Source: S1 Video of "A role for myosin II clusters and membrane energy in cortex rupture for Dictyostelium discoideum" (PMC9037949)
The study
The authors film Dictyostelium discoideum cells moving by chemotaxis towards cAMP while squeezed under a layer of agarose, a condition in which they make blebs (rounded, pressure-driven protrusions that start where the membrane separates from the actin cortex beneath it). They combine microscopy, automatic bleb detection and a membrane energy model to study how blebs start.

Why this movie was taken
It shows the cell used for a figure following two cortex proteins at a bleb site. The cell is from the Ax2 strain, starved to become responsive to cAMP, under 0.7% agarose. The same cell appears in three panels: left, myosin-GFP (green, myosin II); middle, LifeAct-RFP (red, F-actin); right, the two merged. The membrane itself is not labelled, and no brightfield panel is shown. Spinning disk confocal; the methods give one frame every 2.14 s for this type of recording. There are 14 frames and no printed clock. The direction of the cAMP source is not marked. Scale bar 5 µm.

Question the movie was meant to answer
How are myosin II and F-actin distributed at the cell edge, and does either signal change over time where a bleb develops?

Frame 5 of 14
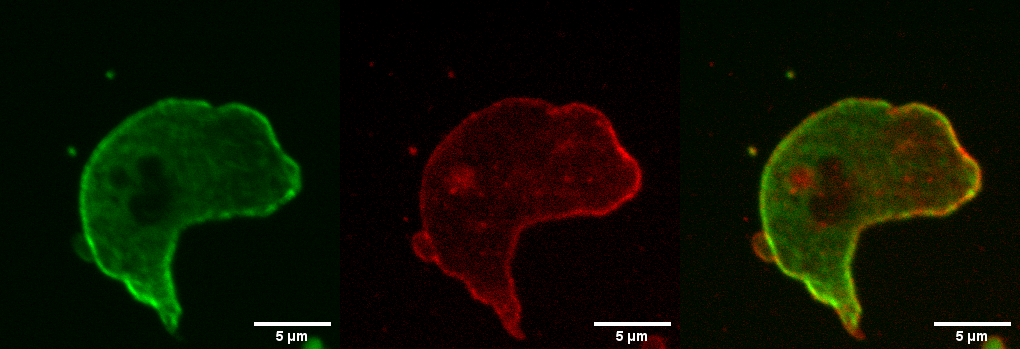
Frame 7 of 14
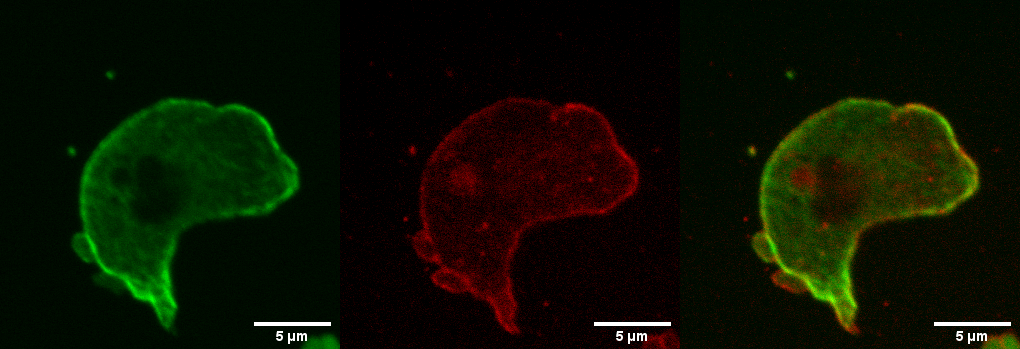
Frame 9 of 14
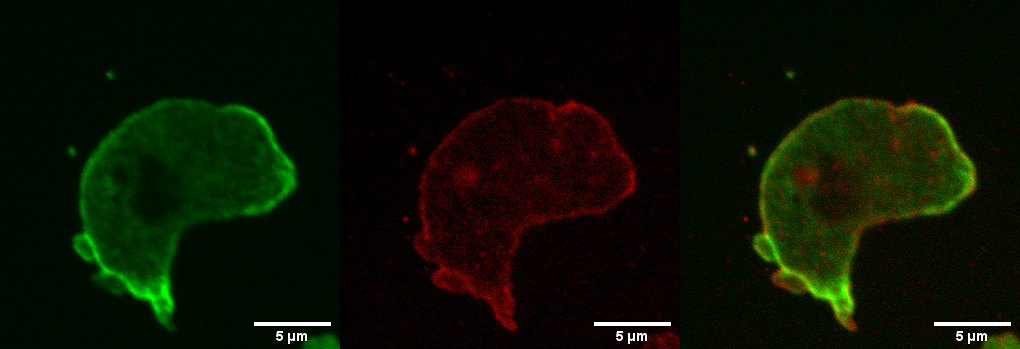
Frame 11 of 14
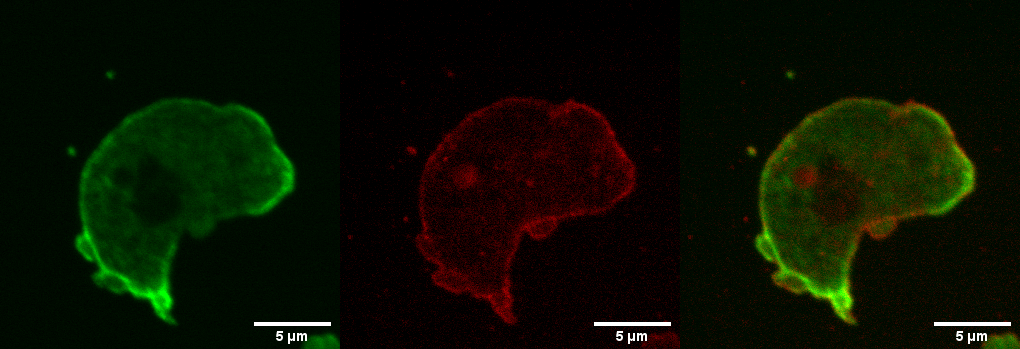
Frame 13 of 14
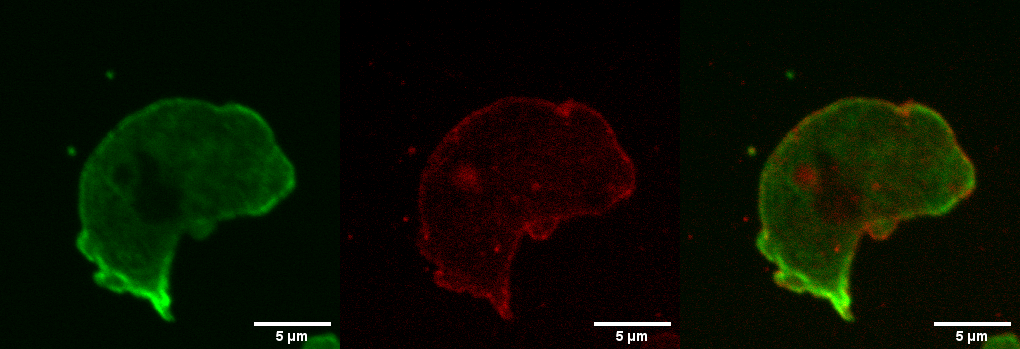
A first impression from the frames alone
A bleb starts where cortical myosin II has thinned, unlike the myosin-rich flank blebs. The flank blebs arise on strongly myosin-lined cortex. The bend loses about half its cortical myosin over about 10 s before blebbing, while LifeAct falls only about as much as in the whole cell. Two routes are possible: high local contractility on the flank, and weakened cortex combined with concave membrane geometry in the bend. The thinning is much wider than the bleb and also affects the convex back, where no bleb forms, so thinning alone does not choose the site.

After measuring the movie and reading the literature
One bleb starts where cortical myosin is lowest
In one squeezed amoeba, two of three blebs arose on average-to-high-myosin edge, but the third arose in an inward bend that was always among the edge's lowest in myosin and lost about 40% more beforehand, while its actin signal fell only as much as the whole cell's.

What could not be tested comes first: this is one bleb of three in one cell, there is no second movie, and nothing was perturbed.

The cell makes two blebs on its outer flank and a third in the inward bend between front and uropod, first visible in LifeAct in frame 10.

The first reader's measurement holds. Cortical myosin at the future bend bleb drops from 75 to 44 grey levels between frames 5 and 9, about 8.6 s, or from 1.43 to 0.87 of the cell mean, the same for three contour settings; over local cytoplasm the fall is 27%. Green debris loses only 9-15%. LifeAct there falls 23%, like the cell (26%) and red debris, with no visible gap. Slight wall tilt remains possible because the LifeAct band widens.

Three results cut against thinning as the story. The bend was at or below the 5th percentile for myosin in every frame 1-10, and rose in frames 1-5. The fall is regional: the bend loses 24-37%, the unblebbed dorsal arc 34-41%, while the front gains. And two mildly concave places lost 32-43% without blebbing. Of the flank blebs, only the second began on clearly rich cortex (91st percentile); the first was at the 67th.

The most economical reading is that shared pressure plus concave geometry can lift membrane where local myosin is low. The site is concave, and its uropod-side shoulder is the most concave point of the bend. Earlier work shows that Dictyostelium blebs prefer concave edge, leave an intact actin scar, and argues against local myosin surges as selectors. But strong concavity and lowest myosin coincide here, so this cell cannot separate them, and the flank blebs were not clearly concave. Cause is untested; 'two routes' is a hypothesis.

The source paper uses this cell in Figs 4A and 5A-B but analyses the flank. It pools 39 blebs to conclude that myosin rises before nucleation, and reports 22% of 51 blebs without a nearby cluster, so a myosin-poor bleb is compatible with its data. In the parts read, this bleb is not described. No search found a per-bleb report of myosin falling beforehand, but two relevant 2014 papers could not be opened.

Next test: sort the paper's existing blebs by edge curvature and ask whether concave ones lack the myosin rise.

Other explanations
(1) Myosin loss weakened the cortex or its attachment and helped trigger the bleb (about 15%). FOR: the fall precedes the bleb by about 8 s; the lowest plateau nearly matches the bleb neck (noticed afterwards); myosin/LifeAct ratio falls 0.81 to 0.47. AGAINST: equal falls at two mildly concave places and on convex dorsal edge gave no bleb; no LifeAct gap.
(2) The source paper's route: a brief myosin rise or a neighbouring cluster triggers the bleb (about 10%). FOR: site myosin rose in frames 1-5; frontward edge (labels 296-316) is at about 1.7; an event under 2 s could be missed. AGAINST: site myosin falls through frames 6-10.
(3) Wall tilt or slight defocus lowers the green peak (about 15%). FOR: LifeAct band broadens 5.5 to 7 px; the fall over local cytoplasm is only 27%. AGAINST: green edge sharpness unchanged, LifeAct peak relative to cell unchanged.
(4) Bleaching alone: excluded for green (debris -9 to -15%, site -41%), but it can account for the LifeAct fall.

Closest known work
NEAREST OPENED: PMC5532237 (Collier 2017, opened in part). Same: blebs favour concave edge and the concave flanks of pseudopods, actin scar intact; it argues against local myosin surges picking the site. Differs: measures talin, not myosin, along the contour over time. LEFT AS NEW: a time course of myosin and LifeAct at one concave bleb site in which myosin falls before the bleb.
PMC9037949 (source, opened). Same cell and method; 22% of blebs without a nearby cluster. Differs: average pre-nucleation rise; no bend time course.
PMC7007555 (passages opened): load recruits myosin to the cortex; blebbing needs myosin II. No per-site trend in those passages.
PMC5051935 (passages opened): confinement raises cortical myosin. No per-bleb time course there.
PMC7849737 (passages opened): suggests front myosin aids blebbing under confinement. No concave low-myosin site there.
PMC12869658 (passages) and PMC12699424 (abstract): no matching report in them.
Two 2014 papers on bleb-driven chemotaxis and bleb-pseudopod cooperation could not be opened; ids tried from memory were not in the open collection.

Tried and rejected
Green bleaching, site saturation, contour setting and normalisation do not create the fall, though over local cytoplasm it shrinks to 27%. A LifeAct gap was sought at the site in frames 6-9 and not found; a sub-resolution gap could be missed. Thinning as a site selector was tested against unblebbed edge, convex and mildly concave, and rejected. No unblebbed edge matches the site in both strong concavity and low myosin, so those two cannot be separated here. My first version said the LifeAct layer was unchanged; it fell 23% in raw signal, like the cell and debris. It also gave the whole back a 25-40% loss; that holds only for the dorsal arc and upper left edge.

